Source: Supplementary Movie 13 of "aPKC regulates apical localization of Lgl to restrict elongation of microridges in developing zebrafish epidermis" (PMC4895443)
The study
The authors ask whether the cell polarity regulators aPKC and Lgl, together with non-muscle myosin II, influence microridges, which are actin-based protrusions on the apical surface of peridermal cells, the outermost layer of the epidermis. They use mutants, morpholino knockdown, overexpression, drugs and live imaging.

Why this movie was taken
It is the wild-type reference for a matching movie of lgl1 morphant embryos. Living, anaesthetised embryos express LifeAct-TagRFP (shown in grey, labels F-actin) from an injected plasmid, so only clones of peridermal cells are labelled and unlabelled neighbours look black. Single panel, confocal, 63x oil objective; stacks had 0.411 µm slice spacing. One frame every 12 min, 36 frames, from 23 to 30 hours post fertilization (about 7 h). No clock or scale bar is visible in the frames supplied. The yellow box appears to mark the 100 x 75 pixel area enlarged in the next movie; it is an annotation.

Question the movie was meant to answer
How do the microridges of wild-type peridermal cells behave over this period, in shape, size and arrangement?

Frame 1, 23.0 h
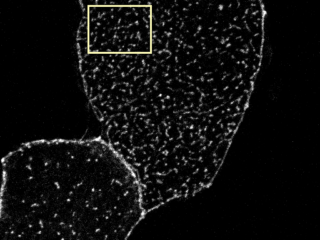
Peridermal cells form the embryo's outermost sheet, sealed to one another by apical junctions and raising actin-filled protrusions from their exposed surface. In other work on fish periderm, these protrusions begin as short pegs of branched and bundled F-actin that lengthen and fuse into ridges, while actomyosin tension in the apical cortex influences how far they grow. The study asks how aPKC, Lgl and myosin II tune that process; this untreated embryo sets the normal course against which loss of Lgl1 can be judged.

At 23 h the system is at an early stage. LifeAct marks F-actin in two touching cells among unlabelled neighbours. The larger cell carries hundreds of separate protrusions, mostly dots and short rods with a few longer, curved or branched ones, spread over its whole apical face without obvious alignment. Continuous actin belts outline both cells, strongest where they meet, as expected of junctional cortex. The smaller cell has far sparser protrusions and more diffuse actin, so neighbours are not in step; it may be less mature, or differ in reporter level or focal depth. A single frame cannot show whether the branched shapes are fusing or splitting, or whether the dots are growing or shrinking.

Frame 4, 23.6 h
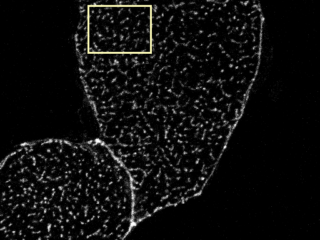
The smaller cell rapidly reaches a protrusion density like its neighbour's, so the earlier suggestion that it was simply less mature looks weak. Most of the gain comes within the first 12 minutes: scattered pegs give way to many dots and short rods as the diffuse actin fades, and by 23.6 h they fill most of its face. One reading is that cortical actin was reassembled into protrusions, perhaps as the apical surface recovered from a disturbance such as contraction or division, neither of which is seen here. A domed surface coming into the imaged depth could look similar.

The larger cell keeps remodelling without clear net lengthening. Its dots, rods and curved pieces change arrangement so much that individuals cannot be followed reliably at this sampling, which suggests protrusions still turn over or move readily. The junctional belt stays continuous while the lower end of the shared contact shifts, through either tissue movement or changing cell shape.

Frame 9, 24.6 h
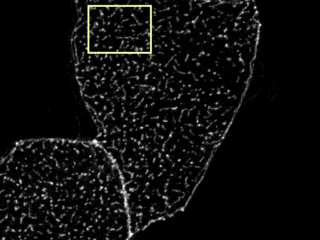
Both cells keep a dense array of separate protrusions while rebuilding it, so this hour brings turnover without clear maturation into long ridges. In the larger cell, dots, short rods and a few longer curved pieces coexist throughout. An actin loop joined to the shared junction at 23.6 h is gone 12 minutes later, and short spurs touch that border again by 24.6 h. Actin probably assembles and disassembles fast enough to offset any joining, though lateral movement could contribute. The smaller cell holds its new density, so its earlier filling-in was lasting.

The cells also reshape. The larger cell's lower edge shortens steadily, by about a fifth over the hour, as its free corner shifts toward the shared border, while the smaller cell's domed upper margin flattens. Junctional tension or movement of unlabelled neighbours could do this. By 24.6 h fine second actin lines run beside parts of the larger cell's margins, perhaps marginal ridges or tilted lateral cortex.

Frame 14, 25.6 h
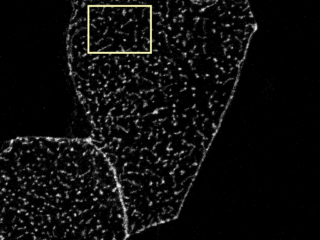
The junctions of the larger cell appear to come under more even tension: its long free margin loses its outward bulge and runs nearly straight between sharp corners by 25.6 h, and its wavy lower edge becomes smooth and slightly shorter. The cell narrows a little, more than the small sideways drift of both cells explains. Contraction of junctional actomyosin could do this, as could pulling by unlabelled neighbours; myosin is not labelled here. The fine second line beside the free margin is largely gone by 25.6 h but persists on the opposite side, which fits lateral cortex turning out of view, or a transient marginal ridge.

The apical protrusions do not follow with net growth. Longer curved pieces, such as those at 25.2 h, lose their recognisable form within 12 minutes, while dots and short rods still dominate. Spurs and small loops keep reappearing along the shared junction, mainly in the larger cell. The smaller cell's protrusions remain dense and mostly punctate.

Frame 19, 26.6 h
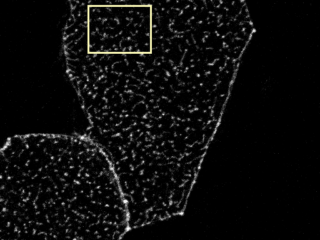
Wild-type cells keep renewing their protrusions while the actin beside their junctions reorganises. In the larger cell, longer winding pieces become more common by 26.0 to 26.2 h, but by 26.6 h dots, short rods and a few arcs predominate again. Elongation or joining therefore appears reversible at this stage, probably because filament assembly and disassembly are nearly balanced. The smaller cell's protrusions stay separate and mostly punctate.

A fine actin line separates from the larger cell's side of the shared junction between 26.2 and 26.4 h, then becomes less distinct. Another forms beside the lower free margin by 26.4 h and persists at 26.6 h, so the loss seen at 25.6 h was temporary. Short marginal ridges may be joining end to end along the border, though tilted lateral cortex could look similar.

The larger cell's opposite margin changes from a smooth curve to angular segments, while the smaller cell's upper edge becomes gently domed. Uneven junctional tension or shifts in unlabelled neighbours could cause this, so even tightening does not describe the whole outline.

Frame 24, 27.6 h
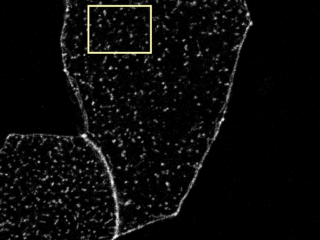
The larger cell is now losing apical actin protrusions, so the near-balance between assembly and disassembly inferred earlier has tipped toward loss. Rods and arcs, still common at 26.8 h, give way to mostly dots by 27.2 h. The dots then thin out, most sharply between 27.4 and 27.6 h, leaving dim, nearly bare patches in the cell's middle. Shortening before disappearance suggests that ridges break down into pegs before the pegs themselves go.

The smaller cell keeps its dense array, so bleaching or an embryo-wide response is unlikely. Junctional actin persists too: the shared belt becomes smoother, with fewer spurs and loops. As that contact shifts toward the smaller cell, mainly after 27.2 h, the larger cell's lower edge lengthens by about a sixth.

Preparation for division is a strong candidate: in other zebrafish epidermal cells, microridges shorten to dots and then fade shortly before a cleavage furrow appears (PMC4309568). No rounding or furrow is visible yet and chromatin is not labelled. Apical relaxation or stretch reducing support for protrusions is an alternative, and doming out of the imaged depth could exaggerate the loss.

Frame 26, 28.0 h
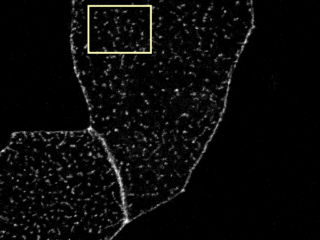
The larger cell's loss of protrusions reaches its low at 27.8 h and begins to reverse by 28.0 h, mainly in its lower half. At the low point only scattered pegs remain there amid a faint cortical haze. Twelve minutes later that half carries over half as many protrusions again, mostly small dots and short rods with a few fine curved pieces and a broken row beside the lower margin. They still cover less of the surface than at 27.2 h, the haze is stronger, and the other half gains few new ones. Reassembly out of diffuse cortical actin seems likely, although the surface returning to the imaged depth could contribute.

The cell also draws in. Its long free margin shortens by about a seventh after 27.6 h, beginning before the protrusions return, the cell narrows by nearly a tenth, and the lower edge moves inward with little change in length. Loss of protrusions followed by contraction fits a cell in mitosis; in other zebrafish epidermal cells the protrusions return first as dots as the furrow forms (PMC4309568). No furrow is visible yet. Apical contraction may itself aid reassembly, since constriction is thought to bring neighbouring pegs together into ridges (PMC10238495), but neighbours could also be compressing the cell.

The smaller cell keeps its dense, mostly punctate array without clear change, so the loss and return belong to the larger cell alone.

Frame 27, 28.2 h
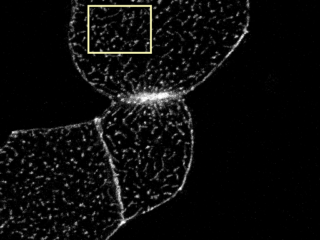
The larger cell is dividing. Within 12 minutes a dense F-actin band has formed across it, and both free margins have been drawn in until the cell is little more than half as wide there. This is almost certainly a cytokinetic ring closing, driven by myosin II, which is not labelled here. The loss of protrusions from about 27.2 to 27.8 h was therefore probably mitotic remodelling of the cortex, matching the shortening, disappearance and return of microridges around division in other zebrafish epidermal cells (PMC4309568). The smaller cell's rapid filling-in after 23.0 h may likewise have followed a division.

The furrow also pulls on its surroundings. Fine actin lines radiate from it into both forming daughters, so tension or cortical flow probably aligns nearby filaments. The corner with the smaller cell shifts toward the furrow, and their shared junction straightens, so adhesion is holding.

Both daughters now carry more distinct rods and curved pieces, while the smaller cell stays mostly punctate. The rapid elongation is therefore local to the dividing cell, consistent with apical contraction promoting it.

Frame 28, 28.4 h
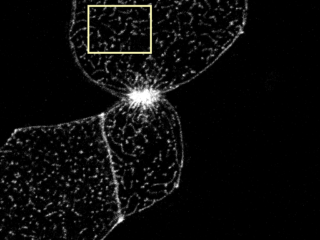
The contractile ring has closed to about two-thirds of its former span, gathering the band into a compact, dense F-actin focus between the daughters. The two margins flanking the furrow draw closer on either side of it, but a broad actin-rich bridge remains and no new junction is visible between the daughters. Filaments radiate from the focus on all sides, more densely than before, so constriction is probably drawing in and aligning the surrounding apical cortex, although new assembly around the ring could contribute.

Protrusions lengthen as the furrow closes. In the lower daughter, short pieces give way to winding, branched ridges, and a nearly continuous line runs inside its free margin; the upper daughter also gains longer curved pieces. Dots and rods probably join end to end as the apical surface contracts: the lower daughter narrows by about a tenth. Crowding by cortical flow is an alternative, but some long ridges lie far from the furrow. The undivided neighbour stays mostly punctate, again tying elongation to division.

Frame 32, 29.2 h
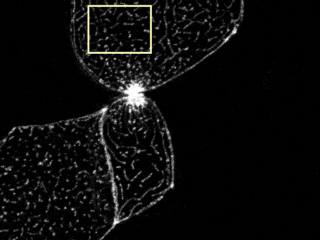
Cytokinesis is slowing into its final stage. The actin band lost about a third of its width in the 12 minutes before 28.4 h, but the focus takes the next 48 minutes to narrow by about a third more. By 29.2 h it is notched at its waist, with a lobe in each daughter, so ring actin is probably being divided between two new cortices. Abscission and a new daughter-daughter junction cannot be resolved. Long rays in the upper daughter give way to dots near the furrow, consistent with falling tension or slower cortical flow there.

The lower daughter keeps narrowing, by nearly a tenth, as its ridges lengthen and straighten. Lines run beside its margins and by 29.0 h distinct oblique rods fill its lower half, replacing many dots. The upper daughter narrows less and elongates ridges mainly on the side away from the box, while the undivided neighbour remains mostly punctate. Continued apical contraction could favour joining; aligned cortical tension could straighten ridges. That these ridges outlast most of the ring's closure suggests more than brief crowding by flow.

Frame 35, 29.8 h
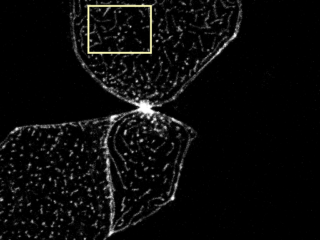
Late cytokinesis gives way to relaxation of the lower daughter. The actin focus shrinks mainly by 29.6 h and loses most of its radial filaments, so cortical flow and tension into it are probably subsiding. No junction is yet visible between the daughters; they meet only at the focus, so abscission remains unresolved.

The lower daughter slowly reverses its narrowing, then abruptly broadens beside the furrow between 29.6 and 29.8 h, as its smooth free margin is drawn into a new sharp corner. An unlabelled neighbour could be pulling there, or the cell could be spreading as ring tension falls. Branched pieces and oblique rods in its middle give way to dots and short rods, starting before the sudden broadening, while long ridges persist alongside the shared junction, following its contour. The elongation noted at 29.2 h was therefore only partly lasting: falling apical contraction may let central ridges fragment, while junctional actin may stabilise peripheral ones. The upper daughter keeps its rods, and the undivided neighbour becomes more uniformly punctate.

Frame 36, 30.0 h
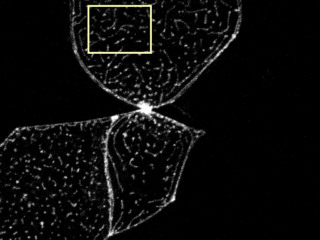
The lower daughter is probably being pulled outward at its new corner rather than simply spreading as ring tension falls. Between 29.8 and 30.0 h the corner extends into a point, the margin from it to the furrow straightens and lengthens, and the margin below turns concave; spreading from within should make it bulge. An unlabelled neighbour is the likely source. Denser actin at the corner where this daughter meets the undivided cell and the furrow-side margin would fit raised tension there too.

The daughters' protrusions now diverge. In the lower daughter, the centre thins to dots and a few arcs, while long ridges persist beside the margins. In the upper daughter, crowded dots near the furrow give way to fewer, longer rods, and winding pieces appear farther away, so joining probably continues there. The actin focus barely shrinks and no daughter-daughter junction is visible, leaving abscission unresolved as the movie ends. The undivided neighbour remains mostly punctate, so ridge elongation here is still patchy and reversible.

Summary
Peridermal cells build F-actin protrusions on their apical cortex and remodel them continually while junctional actin holds the sheet together. At 23.0 h the larger cell carries dots, short rods and a few curved pieces; its neighbour, sparse at first, fills in by 23.6 h. Until about 26.8 h protrusions turn over or move within 12 minutes without lasting elongation. The larger cell then loses many, reaching a low near 27.8 h, and partly re-forms them by 28.0 h, mainly in its lower half. A cytokinetic furrow appears at 28.2 h and gathers into a dense actin focus by 28.4 h, while filaments radiate into the daughters and longer ridges appear. The loss was therefore probably mitotic cortical remodelling, as described in other zebrafish epidermal cells (PMC4309568). Ring tension, apical contraction and cortical flow could each promote joining, but myosin II is not labelled. By 30.0 h the focus is small, the lower daughter's centre has thinned while marginal ridges persist, and the upper daughter keeps long, winding ridges. The undivided neighbour stays mostly punctate.

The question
The movie answers this partly. Wild-type protrusions are mostly separate dots and short rods, spread over the whole apical face without clear alignment (23.0, 25.6 h). Longer pieces come and go, so size does not increase steadily. In the dividing cell, protrusions shorten and thin (27.2–27.8 h), then return and lengthen into curved or branched ridges (28.0–28.4 h); by 30.0 h some run parallel to margins. The neighbour shows no comparable change after 23.6 h, though its signal dims gradually, which could hide faint ridges. Division thus confounds developmental maturation in the larger cell. Few cells, no scale bar and 12-minute sampling prevent general rates or absolute lengths, and this movie alone cannot show what Lgl1 does.

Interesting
Ridge elongation follows division here. Protrusions shorten and thin before the furrow, then lengthen in both daughters but not the neighbour. Division may reset the apical cortex, but it is probably not required for elongation: in the study's separate wild-type movie from 27 to 30 h, cells with no visible furrow also turn dots into long ridges. I am fairly sure of the sequence, less of the cause; imaging many divisions with myosin and chromatin markers, with and without acute myosin inhibition, would test it.

The daughters make almost no new shared border. From 28.4 to 30.0 h they meet only at the actin focus, so unlabelled neighbours may occupy the cleft and separate them after abscission. In the gastrula's surface layer, dividing cells stay linked for a time by cytokinetic bridges (PMC8034978). The geometry is clear, its outcome unknown; labelling all membranes and junctions and imaging for longer would show it.

Margins may stabilise and orient ridges. At 30.0 h long ridges follow the lower daughter's borders while its centre is mostly dots; in other work boundary ridges are prominent by 18 h, well before ridges cover most of the surface at 48 h (PMC6704121). Junctional actin or tension could guide them, though some lines may be tilted lateral cortex. I am moderately sure; three-dimensional imaging with a ridge marker, then laser cuts at junctions, would test this.

